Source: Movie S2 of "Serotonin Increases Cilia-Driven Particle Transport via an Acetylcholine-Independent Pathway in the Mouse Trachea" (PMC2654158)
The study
The authors remove the trachea from freshly killed C57/Bl6 mice, cut it open along the trachealis muscle, pin it submerged in Hepes-Ringer buffer at 30°C, and add polystyrene beads. They track the beads to measure transport by the ciliated epithelium, and test how serotonin and other drugs affect it.

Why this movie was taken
It belongs to the basic description of the bead assay, before the drug tests. It is a single bright-field view of the epithelial surface, seen from the lumen through a 20× water-immersion dip-in objective. There is no fluorescent marker. The small dark round objects are the added beads (mean diameter 2.8 or 4.5 µm in the methods; which size is used here is not stated). Any drug treatment and the orientation of the trachea are not stated. The methods give 200 images per time point, with 20 ms exposure and 85 ms delay between images, but this file has 417 frames, so its real frame interval is unsure. No clock or scale bar is shown.

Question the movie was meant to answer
How do beads move over the epithelial surface, and do they all move in the same way across the field?

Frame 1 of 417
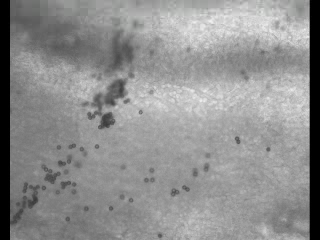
The mouse tracheal epithelium lies opened flat here, viewed from the lumen. Known from other work, its surface mixes multiciliated cells with secretory cells, above basal cells. Dynein motors bend each cilium in an asymmetric beat, typically at 10 to 20 Hz near body temperature, and planar polarity aligns the strokes so that the tissue drives fluid and mucus toward the larynx. Because the tissue is submerged, the beads should mostly report flow just above the cilia, along with any mucus they stick to. The assay asks whether this drive is uniform, or whether it varies with the local density, alignment and activity of ciliated cells.

One frame cannot show beating or transport, and individual cilia are not resolved. The epithelium carries scattered single beads and pairs, plus dense clumps that probably reflect beads sticking to each other or to mucus. Sharp, ringed beads lie near the focal plane, while blurred ones sit at other heights, where flow may differ. The mucosa also curves out of focus in broad bands, perhaps over cartilage rings or folds. The clumps form an oblique trail across the surface; this could be a transport stream or simply where beads settled, and only their movement will tell.

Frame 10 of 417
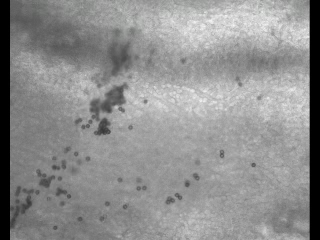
The ciliated epithelium carries its load across the field while the cell mosaic stays in place, so the tissue itself is not drifting. The paths fan out: beads in the upper trail head almost straight down across the folds, and beads downstream turn obliquely toward the lower left. This fits aligned effective strokes whose direction follows the tissue, although the beating itself is not visible, and bulk bath flow could contribute.

Speed is also far from uniform. The single bead and the pair farthest to the right travel roughly two to three times as far as the large clumps, and sharply focused beads near one another also differ. Size is not the whole reason, because many single beads in the lower trail go no faster than the clumps. Patchy ciliary drive, different heights above the cilia and adhesion are all possible. The right-hand pair also turns as it advances, suggesting that flow varies over a few bead diameters or that one side is held back.

The oblique trail now looks like moving cargo rather than settled beads, but beads well outside it move too, so transport is not confined to it.

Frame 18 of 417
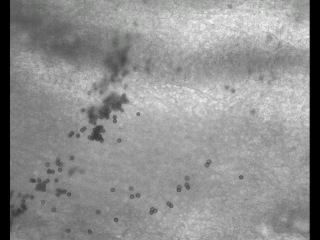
The epithelium keeps moving its load the same general way, but traction now looks local. A three-bead group goes nearly twice as far as the pair beside it, and their gap widens; headings differ by 40 to 50°, from almost straight down in the upper trail to a shallow slant in the lower tissue. Uniform bath flow would not easily do this. Patches of ciliated cells differing in density or stroke alignment could, though height, surface slope and adhesion may contribute.

Near the downstream end of the trail, a small clump with one sharp bead has hardly moved while neighbours advance. It is probably held by an adhesion or lies over a weakly ciliated patch. Nearby beads are also slow, including one that blurs as it advances toward an almost still, out-of-focus cluster, showing that it changes height relative to the focal plane. Upstream, a lone bead beside the compact clump outpaces it nearly twofold, as expected if the clump is dragged or tethered, or if it rides over more weakly driven cells.

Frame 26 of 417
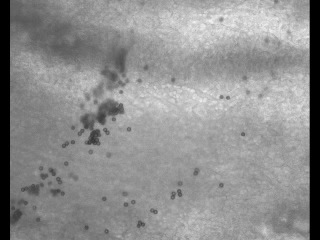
One bead comes off the downstream edge of the compact clump and moves ahead, blurring as it changes height, so the flow the epithelium drives can pull cargo apart. Single beads to the side of this clump travel three to four times as far as it does. Drag on a large or tethered mass could explain its lag, but single beads ahead of it on the same route go only about one and a half to two times as far as the clump, well short of the beads to the side. Weak drive along the trail is therefore as likely as adhesion.

The flow also bends across the tissue. Upstream beads still head almost straight down, a bead leaving the bright fold descends steeply and comes into focus, and a bead farther down the tissue travels more sideways, nearly 40° shallower than the one at the fold. Regional differences in stroke direction or surface slope could explain this.

The downstream clump I called nearly immobile does creep leftward, and part of the almost still, blurred cluster has moved off and sharpened, so these were slow rather than firmly anchored.

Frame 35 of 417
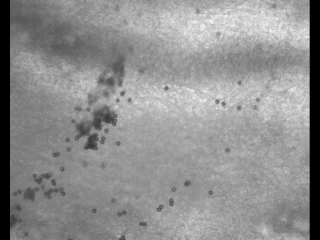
The ciliated epithelium still drives cargo toward the lower left, and cargo size alone now looks like a poor predictor of speed. A three-bead group leaving the lower edge goes about as far as the fastest single beads, yet a sharp pair on the bright fold covers only about a third of the distance of a blurred bead just beside it. That pair probably sticks to mucus, sits in slower flow close to the surface, or lies over weakly driven cells. This weakens my earlier emphasis on size.

Neighbouring pairs in the lower middle are pulled apart, the leading one going roughly half as far again, while two single beads nearby draw closer. Such local stretching and convergence fits uneven flow, though differing heights could add to it.

In the trail, the large upper clump advances and its edge resolves into separate beads. Downstream, a blurred pair comes into focus as it catches up with the slow cluster, so cargo is gathering where transport lags.

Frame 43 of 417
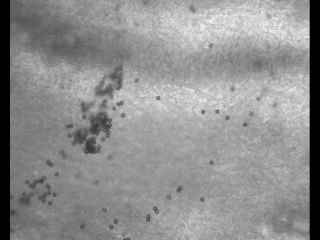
Cilia on the bright fold now pull neighbouring beads along separately, so the pair I thought might be held as one unit was two independent beads. Their gap roughly doubles, with the leader going nearly twice as far although both stay in focus, so a large height difference is unlikely. Local ciliary drive or contact with mucus probably differs over a few cell widths.

Flow also steepens and flattens along its path: the bead farthest right on the fold descends at about 60°, while a lower-middle doublet moves at less than 30°. Three doublets there turn as they advance, as expected in sheared flow. The leading doublet outruns the rearmost more than twofold.

In the trail, the large clump advances about twice as far as the compact clump ahead of it, narrowing their gap; a side pair reaches the compact clump's edge. This cargo crowding fits continued slip or mucus tethering at the front. A free bead beside it goes three to four times as far as the clump, blurring as it changes height.

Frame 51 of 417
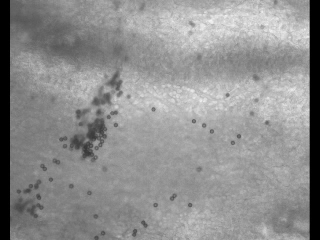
The ciliated epithelium moves the same bead at different speeds as it travels, so speed is not a fixed property of the bead. Last interval the leader of the pair on the bright fold pulled ahead. Now, leaving the fold, it slows and its follower goes about 40% farther, narrowing the gap. A bead behind them also closes in, so cargo bunches here. The leader has probably entered a more weakly driven patch, or touches mucus intermittently.

Along the lower trail, three blurred beads sharpen as they advance, while one to the right of centre goes from sharp to blurred. Beads therefore change height relative to the focal plane, through settling, surface slope or vertical flow, and height could account for part of the speed differences.

The compact clump still lags, moving about half as far as the free bead upstream beside it, but it loosens. Beads along its flank and the large clump's now stand apart as a string, which fits shear working on weak bead-bead or mucus bonds.

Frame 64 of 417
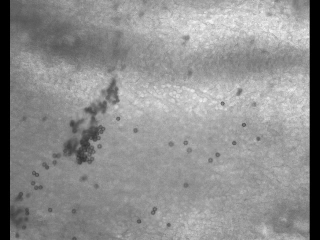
The ciliated epithelium keeps shearing its cargo, but the compact clump, which I described as loosening, now packs tighter. Beads strung along its flank close in, and a free bead beside it travels about three times as far as the clump and catches up alongside. Meanwhile a doublet detaches from its downstream edge and pulls ahead, blurring as it leaves. The clump probably slips on mucus tethers, collecting beads upstream and losing weakly bound ones downstream.

Below the bright fold, the leader that had slowed speeds up again relative to its follower, going about a quarter farther as it blurs while the follower stays sharp. It may have moved into faster flow at another height. Height is not the whole answer: a sharp bead still on the fold goes only about a third as far as sharp beads below it, suggesting local weak drive or adhesion.

All beads briefly stop together at the start, more likely repeated frames than ciliary arrest.

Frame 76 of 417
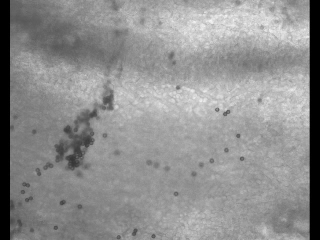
The epithelium's transport still differs over short distances, and coming into focus does not by itself slow cargo. A doublet crossing the bright fold sharpens, slows in the second half of the interval and closes on the sluggish sharp bead, which goes only about a third as far. A single bead to its right also sharpens but keeps its speed and is among the fastest here. Weak ciliary drive or mucus contact in that patch could explain this, although the surface slopes, so equal focus need not mean equal height above the cilia.

Along the trail, the compact clump again loses beads: two blurred ones move past its downstream edge, one having slipped along its flank. The doublet released earlier turns, sharpens and travels three to four times as far as the clump, supporting slip on weak tethers. Beads strung out downstream move little faster than the clump, so slow transport extends beyond it.

In mid-field, three beads blur together while a rear one catches the leader, suggesting a shared change in height.

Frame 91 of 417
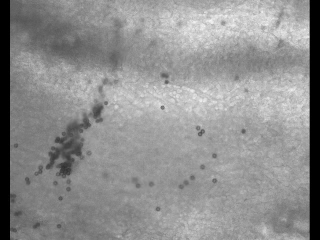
The epithelium, or the mucus on it, holds cargo back only temporarily at the bright fold. The sluggish sharp bead starts at about half the speed of the doublet behind it, then keeps pace once the doublet reaches it and the three travel as a tight group. This weakens firm adhesion as the explanation. It probably left a weakly driven patch or lost a mucus contact, or the doublet drew it along.

The trail compresses lengthwise because its upper clump advances nearly twice as far as the compact front. Two beads just released from that front come into focus and go about three times as far as it does, so the cilia around it drive free cargo well and the front's lag again fits slip or tethering.

Transport also converges in mid-field, where rear beads in a row gain on a slower leader. Headings still differ: the bead farthest to the right descends at about 60°, its lower neighbour nearer 40°, so flow direction remains regional.

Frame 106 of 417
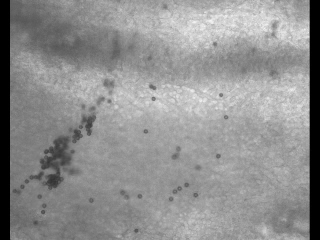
The ciliated epithelium now stretches cargo as it leaves the bright fold and bunches it in mid-field, so speed appears to follow place on the tissue. The doublet draws away from the single bead it had caught, going about a fifth farther, so neither lasting adhesion nor towing explains their earlier shared pace. To its right, two beads sharpen while crossing the fold, and the leader goes nearly half as far again as its follower. Downstream in mid-field, a rear bead goes about 50% farther than the leaders it approaches. Drive probably rises off the fold and weakens beyond it, though a sloping surface would foreshorten motion on the fold.

The trail has stopped compressing: its compact front speeds up by nearly half, so it no longer lags the upper clump. The trail may be one slow raft, with beads linked to each other, or a route of weak drive. Three beads just ahead go nearly twice as far as the front, while a bead along its flank blurs heavily and gains less. Local flow beside the raft therefore varies, possibly with height.

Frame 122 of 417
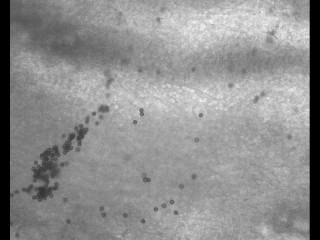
The ciliated epithelium now stretches the mid-field row it had been bunching. The row's leader goes about 60% farther than its rearmost bead and every gap opens, although all stay fairly sharp. Just upstream, a rear bead still goes about a quarter farther than the one it follows. A narrow zone of weak ciliary drive, with faster flow beyond it, would explain both; modest height differences remain possible. If so, the followers should speed up when they get there.

Below the fold, the single bead that had dropped behind its doublet now goes about a sixth farther, blurred, and closes up again while the doublet turns and sharpens, so their separation was brief. A bead ahead of them fades almost out of focus without slowing much, while others in mid-field sharpen, so vertical displacement is also local.

Along the trail, a blurred pair leaving the fold goes about twice as far as the clumps, again feeding the slow raft from behind. One bead lingers beside its front, then sharpens and moves ahead, fitting release from a contact or entry into faster flow.

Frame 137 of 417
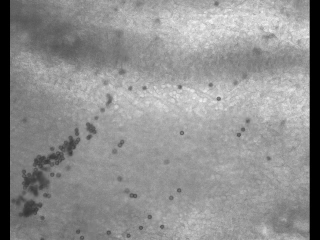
The epithelium's drive in mid-field now looks like a patchwork of faster and slower zones. The row keeps stretching, its leader going about 40% farther than its rearmost bead, but that leader gains on the next bead downstream, which covers only about 60% of its distance at similar focus. A single narrow slow zone with sustained faster flow beyond it, as I proposed, is therefore too simple.

Speed-up below the fold gains support: the right-hand pair leaving it sharpens and goes about twice as far as a sharp bead still on it, though surface slope may exaggerate this.

The slow raft is losing its unity. Its compact front now goes about 40% farther than the upper edge of the clump behind, opening a gap, so the front no longer limits the trail. Release of a mucus tether or faster local flow could explain this.

All cargo, even the clumps, takes a longer step late in the interval, more likely uneven frame timing than synchronous ciliary acceleration.

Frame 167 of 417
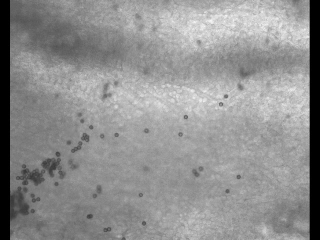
The slow patch on the right of the fold now looks like a property of the epithelium there, because different beads slow in turn at that site. A bead starting just below it takes a short first step, then speeds up as it leaves. Two more enter, sharpen and cover only about half the distance of beads farther left on the fold. Locally weak or misaligned cilia, or adhesive material on the surface, are the likeliest causes; foreshortening on a steeper slope remains possible.

Upstream of the fold near its right end, a second slow place lets go of its load. A knot of beads that had been creeping there moves off, goes about three times faster across the dark band and arrives at the fold as a blurred aggregate, while new beads creep in behind it at about a third of the speed of beads to their left.

Off the fold, the three-bead group slows and bunches in mid-field, while another bead blurs there and almost stops. A doublet nearer the trail makes about a half turn while advancing, as sideways variation in flow would cause.

The trail's front leaves the view. The clumps behind travel roughly half as far as free beads, so losing the front did not free them.

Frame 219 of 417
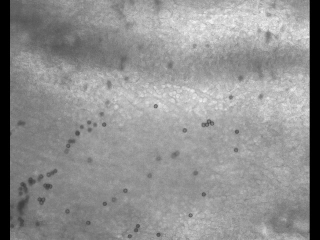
The slow patch on the right of the fold holds back new cargo again, strengthening the case for a local property of the epithelium. The sharp pair there first creeps, then moves about three times faster on leaving. The blurred aggregate behind it sharpens into separate beads, slows and packs together while one bead breaks away ahead; the group then speeds up below the fold. Weak cilia or resident mucus would fit. Foreshortening alone would not easily make such close neighbours part so abruptly.

At lower right, a sharp bead almost stops while its neighbour keeps going. Brief contact with mucus or the cilia is likelier than a wide weak zone. The three-bead group that bunched earlier now sharpens and separates, so that bunching was temporary.

The main clump is leaving the view, drawn out along the flow. Behind it, the next aggregate unravels into a string, moving about a third farther than the clump but still lagging a free bead alongside: loose cargo shears apart yet stays slow.

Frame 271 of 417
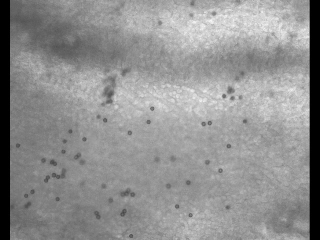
The epithelium now shows a repeated fast stretch in mid-field, so transport there depends on place. A pair, then the four-bead group, then two single beads each travel about one and a half to two times as far while crossing the same site out of focus. The pair and group then sharpen and slow, bunching in lower mid-field. Beads are probably lifted into faster flow, or follow a change in surface height over better-driven cells.

At lower right, the almost-stopped sharp bead stays fixed throughout, so I was wrong to suggest brief contact. Another bead passes within about three diameters, which points to adhesion at that spot rather than wide ciliary failure.

On the right of the fold, another pair slows to under half the speed of a bead farther left, then accelerates on leaving, again supporting a local slow patch. A new aggregate enters at the head of the old trail, so this route persists after the main clump has gone.

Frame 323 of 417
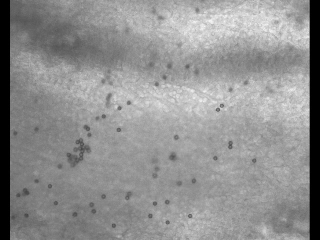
The slow patch on the right of the fold again delays different cargo, and its sideways limit now shows. The aggregate there packs together, then its lead beads cover nearly three times as much ground per step after leaving. A sharp pair replaces it and creeps at about a third of that later speed. A blurred doublet farther right crosses the same band roughly three times faster than the pair, although it may ride higher. So faster transport flanks the patch on both sides, favouring local ciliary weakness or resident mucus over a slope shared along the fold.

A released triplet then blurs and speeds up in mid-field, where earlier beads did, supporting a fast stretch there.

On the old trail, the new aggregate sharpens into separate beads. Its tail catches its front, packing it into a ring-like raft that loosens as the front blurs; single beads shed ahead. This rearrangement suggests weak, pliable bead or mucus bonds.

The stuck bead stays fixed while others pass, again indicating adhesion.

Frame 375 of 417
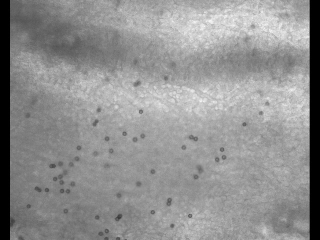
The slow patch on the right of the fold now releases paired beads one at a time, so it holds them individually. The leader of the creeping pair leaves first; its follower takes steps only about a third to half as long, then matches the leader's speed once past the same place. Of the next two beads one creeps in the same way, while its neighbour, only about two bead diameters to the side, crosses distinctly faster. The patch therefore seems sharply bounded, which supports weak cilia or adhesive material over a few cells and argues against a bond between the beads. By the end no bead lies on it.

Along the old trail, the ring-like raft opens into a chain and leaves the view, and transport behind it changes. Single beads and small groups on this route now go about 1.6 times as fast as single beads and clumps did there before, while beads elsewhere speed up far less. Stronger local ciliary drive, loss of sticky material carried off with the raft, or beads riding higher could each explain this. A strongly blurred mass beside the raft travels almost twice as far for a time, then sharpens into about three beads, which is consistent with height mattering.

Beads bunch again in lower mid-field. Another passes within about three diameters of the stuck bead without slowing, strengthening the case for point adhesion.

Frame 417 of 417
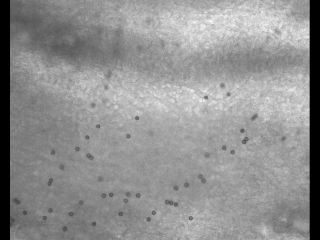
The epithelium's regional pattern largely persists to the end, and cargo still heads toward the lower left at speeds set mostly by where it is. On the right, beads cross the fold at an even pace and go about 1.4 times as fast below it; they pass to the side of the slow patch, which no bead crosses now, so this interval does not test it. In lower mid-field, a triplet slows to about two-thirds of its earlier step and bunches, and a following doublet slows there too. Such renewed delays at a fixed site favour local differences in ciliary drive or surface stickiness.

The old trail remains the exception. It stays about as fast as the rest of the tissue, so its earlier slowness was not permanent. A doublet there blurs and goes about 1.7 times as far as its follower, then sharpens and slows. In mid-field, however, a blurred pair covers only about 70% of the distance of a sharper bead upstream, so my link between height and faster flow is not general.

The stuck bead has shifted about half its diameter, across rather than along the flow, while the cell mosaic stayed put, so its hold yields: a loose tether or a small change of contact. Transport therefore shares a direction but not a speed; ciliary beating itself remains unseen.

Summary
The tracheal epithelium drives cargo across its surface, most likely through multiciliated cells whose aligned strokes push fluid. Beating is not resolved, so bead motion is the evidence. Beads move over a cell mosaic that stays still throughout, which rules out tissue drift. Their paths run almost straight down above the bright fold and bend toward the lower left beyond it. Speed depends strongly on place, which accounts for about 60% of its variation. A patch on the right of the fold slows about 20 beads and small groups in turn (frames 21–357), to about half the speed of its flanks, and they more than double their speed on leaving. A second slow place lies upstream of the fold near its right end, where knots of beads form. Mid-field is fast and lower mid-field slow. On the oblique trail, clumps gather, pack, loosen and shed beads (26–375), but single beads there were about as slow as clumps until roughly frame 345, then went about 1.6 times faster after the last raft left. One bead stops near frame 207 and hardly moves again.

The file holds only 200 different images, the number in the methods, shown with repeats. If they are 85 to 105 ms apart, and if the scale of the companion movie's 20 µm bead applies, typical beads go roughly 30 to 40 µm/s. A later version of this assay measured about 53 µm/s at baseline (PMC5890243).

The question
The beads share a general direction but do not all move alike. Speeds differ severalfold, and headings differ by about 50 to 60° between the upper trail and the lower right. The same delays recur at fixed places, so location on the tissue matters as well as the bead, although the trail shows that a slow place can change. The movie answers how beads move clearly, mainly in relative terms. It answers why only partly: ciliary activity, adhesion, height and surface slope are not separated, and bulk bath flow is not excluded as a contributor. Focus is only weakly related to speed. Nor does the movie show whether transport runs toward the larynx.

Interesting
1. The slow patch on the right of the fold is only a few cells across, and neighbours on both sides pass faster (frame 323). It could be a cluster of non-ciliated cells, misaligned cilia or sticky material. I am confident of the delay, unsure of its cause; beads there are unusually sharp, so height may differ. High-speed imaging of beating there, focus stacks for bead height, then staining for acetylated tubulin, basal-body orientation and mucins would test it.

2. The trail was slow for single beads as well as clumps, then sped up after frame 345. Clump drag alone cannot explain this. Lifting of a sticky film, recovery of local beating or a change in bead height are guesses. Later work treats this kind of preparation as mucus-free (PMC5145217, PMC5890243), so mucus tethers should not be assumed. Repeated bead pulses over one site with beat imaging, non-adhesive coated beads and a mucin label would help.

3. One bead stays put, shifting only about half its diameter, while others pass within three diameters. It may hang on a loose strand or on a cell surface. Point adhesion is likely, its nature a guess. Optical tweezers and lectin staining could distinguish these.

